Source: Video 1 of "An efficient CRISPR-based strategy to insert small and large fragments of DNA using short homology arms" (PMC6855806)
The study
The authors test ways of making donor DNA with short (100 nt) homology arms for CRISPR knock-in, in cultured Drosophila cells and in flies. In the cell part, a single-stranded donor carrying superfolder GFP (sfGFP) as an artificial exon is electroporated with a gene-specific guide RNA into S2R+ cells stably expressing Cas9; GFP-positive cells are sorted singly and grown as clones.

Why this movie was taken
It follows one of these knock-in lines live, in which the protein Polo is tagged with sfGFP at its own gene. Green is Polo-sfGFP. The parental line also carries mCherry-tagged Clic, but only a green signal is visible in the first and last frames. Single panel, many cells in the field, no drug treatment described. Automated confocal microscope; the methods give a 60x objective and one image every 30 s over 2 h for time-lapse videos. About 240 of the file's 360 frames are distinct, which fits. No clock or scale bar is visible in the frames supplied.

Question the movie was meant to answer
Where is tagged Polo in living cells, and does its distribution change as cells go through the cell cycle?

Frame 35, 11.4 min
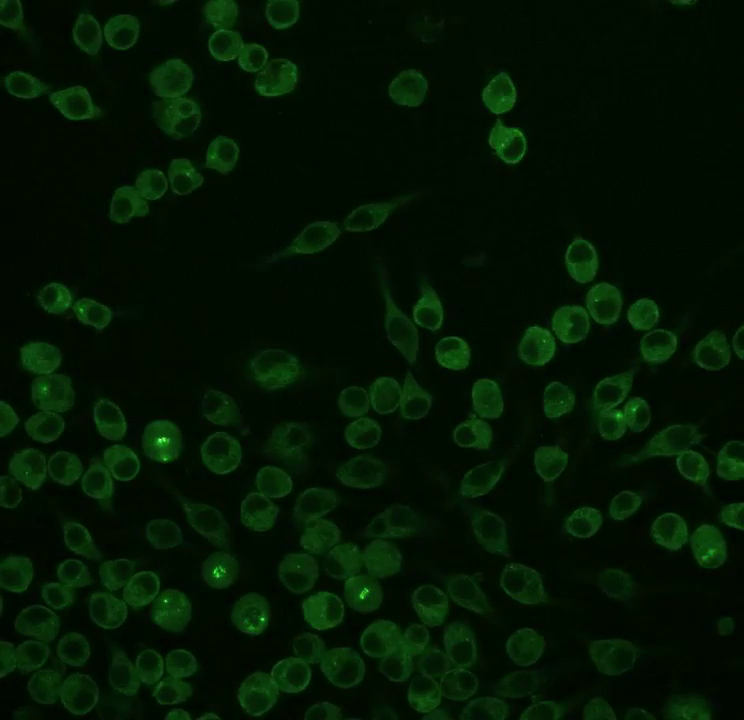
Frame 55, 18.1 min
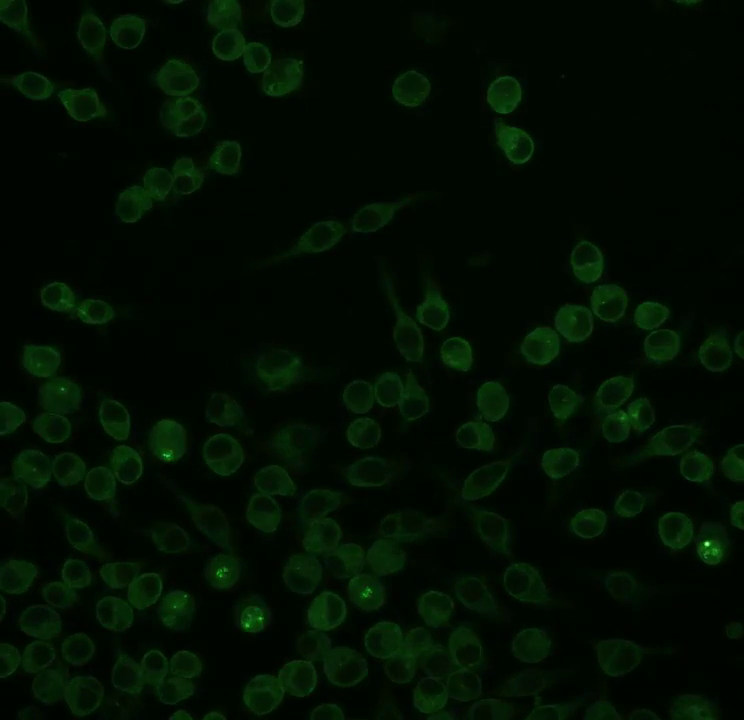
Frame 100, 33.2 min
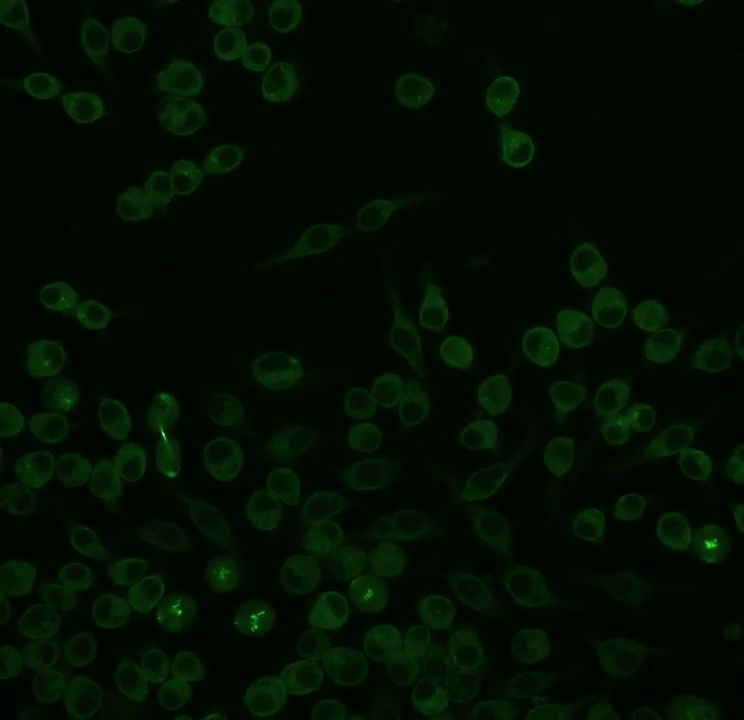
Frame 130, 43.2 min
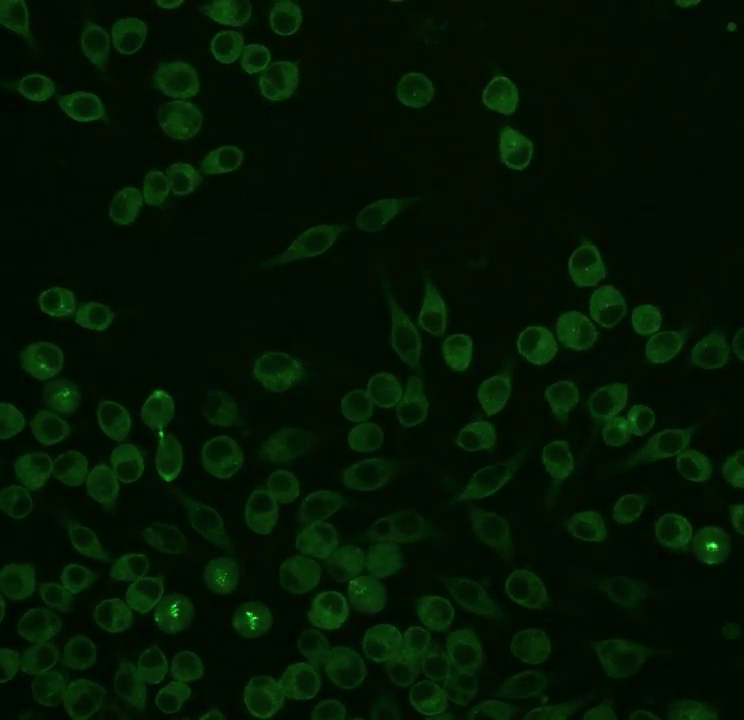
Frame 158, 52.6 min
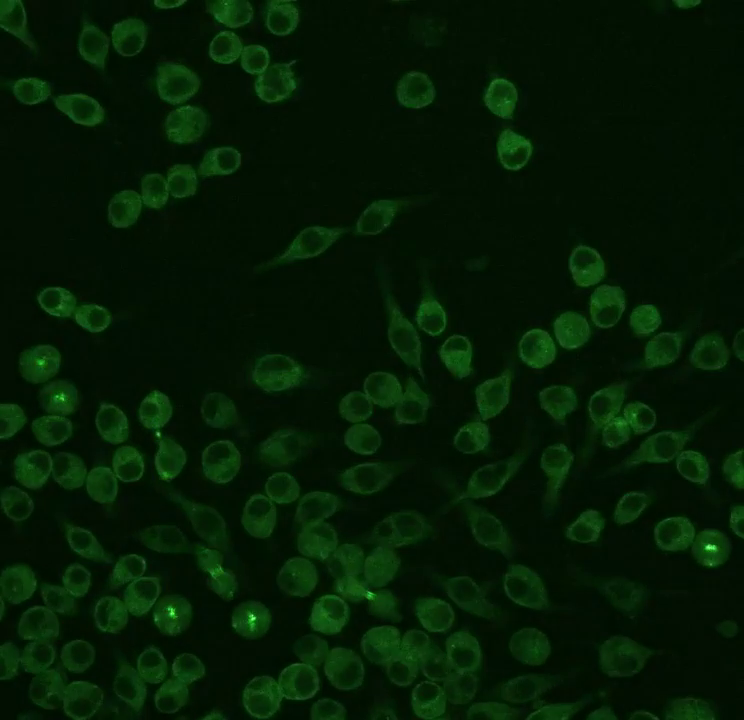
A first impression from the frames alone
Cells that enter mitosis during imaging stay before anaphase for a very long and variable time with Polo still docked. Seen: the first prophase cell has nuclear foci by about 11 min and is still unsplit at 120 min, and the cell near the first division is unsplit from about 22 to 120 min. The far-right cell waits about 95 min and another about an hour before dividing. The first prophase cell's foci are already an ordered central group by about 50 min, so chromosomes look roughly aligned for much of the wait. Inference: the checkpoint stays active despite apparent alignment, through a few poor attachments, centrosome or ploidy abnormalities common in cultured lines, light damage, or reduced function of tagged Polo. Sustained kinetochore Polo could also help prolong signalling. The background does not predict this delay.

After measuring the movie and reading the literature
Fly cells stall before dividing during filming
In a two-hour movie of fly cells with fluorescent Polo, all five cells that could be timed waited about an hour or more before separating their chromosomes, longer than published averages; the cause was not tested, and light exposure is the leading suspect.

The delay is real in this movie; its cause cannot be tested with it. No untagged parent, second clone, light-dose series or checkpoint marker is available.

Seven cells enter mitosis on camera, seen as Polo-sfGFP flooding the nucleus and docking as foci. Two enter too late to be informative. All five others wait about 55 min or more after nuclear filling. Two divide, after about 55 min (A) and about 87 min (far-right R). Three remain undivided at the end: P1 after at least 99 min, L after at least 91 and L2 after at least 57. R has a plate by about 33 min and waits some 73 min more, so its delay falls mainly after alignment. Three cells already mitotic at the start divide at about 16, 43 and 43 min, with unknown total durations.

The nearest comparison is S2 cells with a Polo::GFP transgene, filmed at the same interval: 36 +/- 4 min from the same landmark to anaphase, 14 cells. A second S2 study gives about 48 min for all of mitosis. Neither is a matched control. Kinetochore and pole speeds here, assuming a 10 um cell, agree with published values, so a gross clock error is unlikely; the midzone Polo band is however rather late, which could reflect a cool stage or generally slow mitosis.

The leading explanation is light. The second study warns that laser exposure arrests S2 mitosis, used vitamin C and discarded slow cells, and says untreated S2 mitosis is variable. The source paper mentions no antioxidant. Evidence against is reported too: noise relative to signal does not worsen, several cells divide despite long exposure, and the published Polo::GFP cells were filmed at the same rate without delay. I therefore give light about one half, clone variability about one quarter, and altered tagged Polo about one seventh.

The first reader's checkpoint idea is possible but unseen. Sustained Polo does not help it: the foci-to-surround ratio is 2.72-3.69 in five cells about to divide and 2.88-3.42 in three that do not.

The source paper reports no mitotic timing in its text, Figure 2 and supplements, or the files searched. What is new is only the durations in five cells of this knock-in line. The movie should not be used for mitotic timing without a low-light film of the parent beside it.

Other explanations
1. Intrinsic slowness or variability of this S2R+ clone (ploidy, centrosomes, a few bad attachments): about 0.25. For: 'more variable and often looks abnormal even in untreated cells'; cell A has a second Polo-bright mass. Against: published averages are shorter. The parent was not filmed.
2. The internal sfGFP exon at the endogenous gene alters Polo function: about 0.15. For: no functional test found in the text read; Polo is not on the western. Against: tagged Polo docks normally and anaphase and furrowing follow; a Polo::GFP transgene gives 36 +/-4 min, n=14, though with untagged Polo present.
3. Sustained kinetochore Polo prolongs the checkpoint: about 0.03. Precedent in human cells, abstract only (PMC7608062). Against: foci ratio overlaps between dividing (2.72-3.69, n=5) and undivided cells (2.88-3.42, n=3).
4. Clock error: about 0.03. Against: in D0 kinetochores move about 15-17 px in 4 min and one pole about 14 px in 7 min; assuming a 10 um cell this is about 0.016 um/s, and 0.017 um/s for both poles, versus published 0.0098 +/-0.0047 and 0.017. For a faster true clock: the midzone Polo band appears about 6-8 min after anaphase here against 2.5 min with a 301 s spread published.
5. Small sample or a cool stage, about 0.04: temperature for the time-lapse was not found, and the late midzone band would also fit a generally slow mitosis.

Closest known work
Nearest: PMC1894651 (D'Avino et al. 2007, opened): Polo::GFP in S2 cells, 30 s interval, nuclear Polo peak to anaphase 36 +/-4 min, n=14. Same protein, landmark and interval; differs in transgene versus knock-in, S2 versus S2R+, and duration (here about 55 to >=99 min).
PMC3080273 (opened): S2 nuclear breakdown to telophase about 48 min; states that laser light arrests S2 mitosis and untreated S2 mitosis is variable. Same phenomenon, stated without data; no Polo tag.
PMC10620154 (opened): light-prolonged mitosis in human cells; differs in organism and stage.
PMC5433843 (opened): checkpoint-dependent metaphase delay in S2 lacking PP1-87B; similar look, different cause.
PMC6779278 (opened): S2 mitosis lengthened by CENP-A depletion through the checkpoint.
PMC7608062 (not opened; abstract).
What is left as new: only the durations in this particular endogenous Polo knock-in line, five informative cells.

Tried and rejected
Swapped cells: rejected by following each in place. Repeated frames: evenly spaced padding only. Docked Polo level as a marker of the stalled state: overlapping values. Bleaching as proof of dose: inconclusive, contrast falls but noise/signal does not worsen. A gross clock error: unlikely from anaphase speeds, though midzone timing is slow. Bright pair at upper right: stays interphase. Left-edge cell: first crop missed it; recentred, it enters only at about f341-354. Discarded: first tracker and tracks D0-D2 in a check, which were off target.

